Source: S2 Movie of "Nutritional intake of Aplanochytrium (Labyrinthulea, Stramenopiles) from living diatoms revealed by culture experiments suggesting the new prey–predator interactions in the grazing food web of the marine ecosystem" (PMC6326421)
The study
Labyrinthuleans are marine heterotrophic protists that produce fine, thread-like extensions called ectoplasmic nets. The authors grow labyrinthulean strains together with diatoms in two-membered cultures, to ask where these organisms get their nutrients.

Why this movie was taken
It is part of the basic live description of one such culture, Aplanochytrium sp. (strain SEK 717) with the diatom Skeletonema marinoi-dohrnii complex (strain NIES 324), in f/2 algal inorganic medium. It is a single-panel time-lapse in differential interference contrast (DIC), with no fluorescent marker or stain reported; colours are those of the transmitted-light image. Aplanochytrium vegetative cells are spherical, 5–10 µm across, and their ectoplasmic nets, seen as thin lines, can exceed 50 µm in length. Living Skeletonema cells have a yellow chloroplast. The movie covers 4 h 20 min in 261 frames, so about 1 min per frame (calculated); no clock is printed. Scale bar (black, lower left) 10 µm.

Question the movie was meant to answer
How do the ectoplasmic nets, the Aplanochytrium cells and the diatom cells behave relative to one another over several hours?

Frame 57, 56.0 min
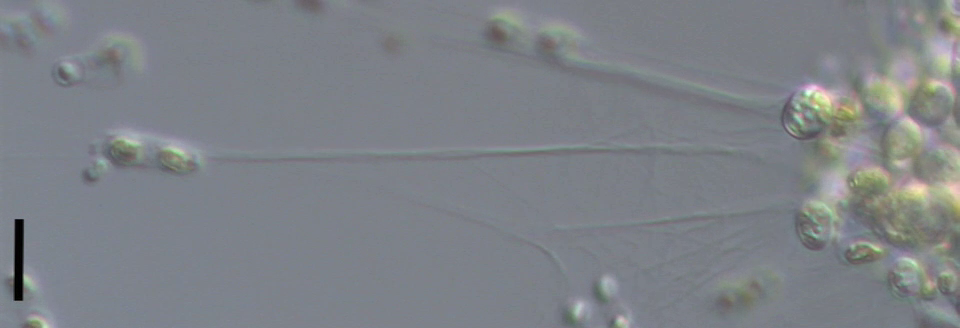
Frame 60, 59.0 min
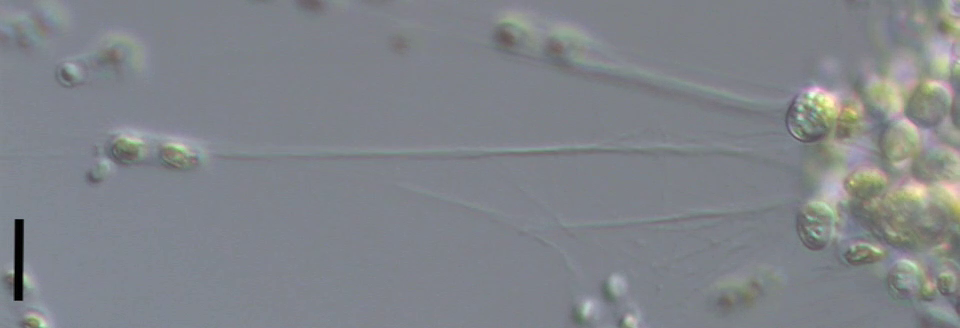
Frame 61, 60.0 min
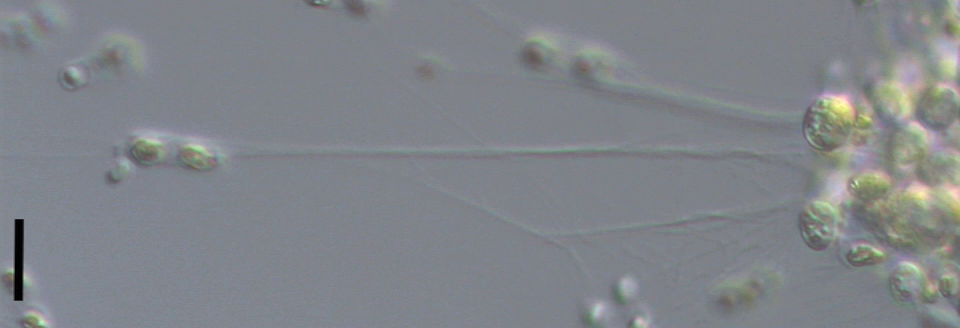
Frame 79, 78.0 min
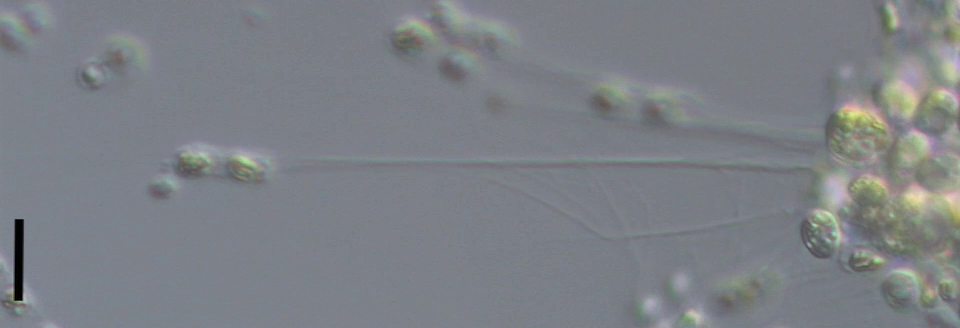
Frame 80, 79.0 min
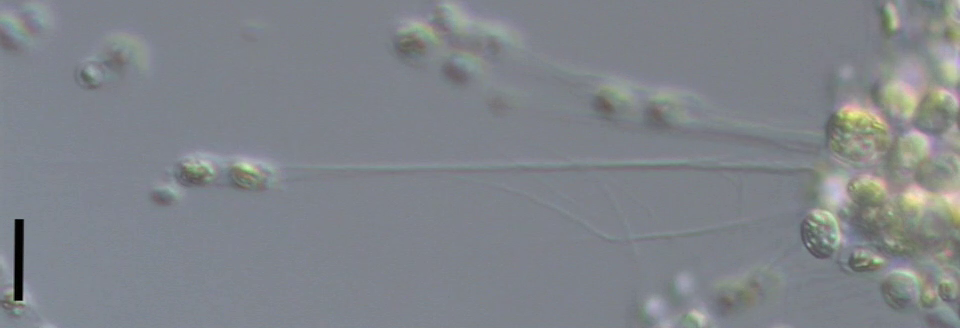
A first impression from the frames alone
A colourless, net-associated cell appears to acquire yellow pigment as its small yellow neighbour disappears into its outline. Frames show: from 0 to about 52 min the cell is refractile, granular and nearly colourless. Yellow bodies lie between it and the next cell and dwindle from at least two lumps to one. At 59-66 min the last lump meets or overlaps the cell. By 74-81 min no separate lump remains, a yellow cap fills one side of the cell, and its outline looks somewhat larger. The yellow then spreads among the granules and stays to the end, and threads still reach this cell's surface at 104-118 min. Established knowledge: labyrinthuleans are mostly regarded as absorptive feeders through the net, with engulfment reported only in some relatives. Inference: this could be whole-body or chloroplast uptake, which would be unexpected. Rotation of an already pigmented cell, or a diatom lodged above or below it, is still a serious alternative. The notes treat each step cautiously, but the lasting change from colourless to pigmented deserves a test.

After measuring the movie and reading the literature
Cell turns yellow as it is jerked sideways
In one cell of one movie, a nearly colourless net-making cell seems to turn yellow, but most of the colour arrives in a single frame as the shortening net jerks it against yellow material already beside it, so swallowing of a diatom is not shown, though one focal plane cannot rule it out.

What cannot be tested comes first: this is one cell in one focal plane, with no z-stack, chlorophyll signal or membrane dye. Position inside or outside the membrane is therefore open.

Labyrinthuleans feed through their nets, so an Aplanochytrium cell taking a whole diatom or its chloroplast into its own body would be unexpected. The first reader saw a pale cell at the aggregate edge turn yellow as a small yellow neighbour vanished. The change is real, but its course differs from that description.

The yellow index is 17-23 for an hour, 24.6 at frame 60 and 36 at frame 61. In that step the sling of threads contracts: the cell moves about 2 um and the attached diatom pairs 19-26 px, while debris and aggregate hardly move. The neighbour is still a separate body for several minutes, so its disappearance did not make the cap.

Where did the yellow come from? At a middle threshold, yellow inside the outline rises by 20.5 and outside falls by 20.4, total change 0.1%. Moving the outline alone predicts 42.6 units against 42.0 observed. That fits yellow already beside the cell being brought across its outline. Three results count against the simplest version. At other thresholds the total changes by -6% to +40%. The cap's peak travels with the cell and brightens, so the material is attached to or in the cell, not a still background. And the lump's own loss covers less than half of the gain. Rotation of a rim patch, present from the first frame and growing from frame 53, may contribute.

Later the cap hugs the rim, sticks out above the outline at frames 97-103 and fades. The lower half of the cell stays yellower until about frame 220, also against a purely outside source. In S1 one cell carries a yellow body on its rim for hours with little interior colour. In S3 one diatom beside the aggregate bleaches with no visible yellowing next to it. No similar colour gain was seen in sampled frames of four other movies, without a full census.

The passages read in the source do not mention the change, though Fig 2 contains it unmarked. Figs 1, 3 and 5 and S1-S2 Figs show pale predators, bleaching diatoms and nets, not engulfment. Phagotrophy is known in other labyrinthulomycetes. No report was found for Aplanochytrium.

Seen: yellow crossed one cell's outline, mostly in one frame, during a jerk. Untested: why, and whether it entered. Uptake keeps about 8%.

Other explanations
1. Rotation of a cell that already carried pigment on or in its rim, about 17%; it may act together with the best reading. For: rim patch from frame 1, precursor from frame 53, cap peak travels with the cell, granules rearrange. Against: hidden pigment still absorbs in transmitted light, so rotation alone does not explain the matched outside loss at threshold 15.
2. Uptake of a yellow body or chloroplast into the cell, about 8%. For: cap travels with the cell and brightens; lump zone shrinks at the jerk; lump lost into the outline by frames 66-82; yellow among granules by frame 100. Against: one-frame onset, lump still outside, no cup, vacuole or invagination seen. Test needed (optical sections) cannot be run.
3. Pigment or contents arriving through the net, or digestion tint, about 5%. For: the lower half yellows too. Against: onset tied to movement; in S3, 1 diatom beside the aggregate bleaches between frames 55 and 58 with no visible yellowing next to it, judged by eye.
4. Focus, colour or compression change alone, about 5%. For: 60->61 is one of about 10 large-difference steps, and the peak sharpens. Against: most others have no regional motion, this one does, and the colour persists.

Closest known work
PMC6326421 (source, opened): nearest. Same organism and culture; pigment loss in diatoms and net absorption. Left over: one unannotated cell whose outline becomes yellow.
PMC13685785 (passages opened): aplanochytrids with many algae; predation scored by aggregation, shrinkage or fading of algal contents, and increase of aplanochytrids; no engulfment in the returned passages.
PMC3544814 (passages opened): phagotrophy in Diplophrys and Amphifila, and in an amoeboid stage of two thraustochytrids grown with bacteria; different taxa and prey.
Searches returned no Aplanochytrium engulfing a diatom. Nothing established is left as new.

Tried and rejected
Cell sliding over motionless yellow material: matched in amount (42.6 against 42.0) but rejected as the whole story because the yellow peaks move with the cell.
Template tracking through frame 61: lagged; replaced by hand-placed centres, with centres before the jerk shifted 3 px down.
Splice or duplicate frames: no duplicates; a short pause at 60-61 cannot be excluded.
Stage drift and background colour shift: rejected.
Optical-density version: inside 91 -> 154, outside 191 -> 117, total 282 -> 271 at frames 60 -> 61.
S5 too coarse; S4 no event seen in 4 sampled frames.

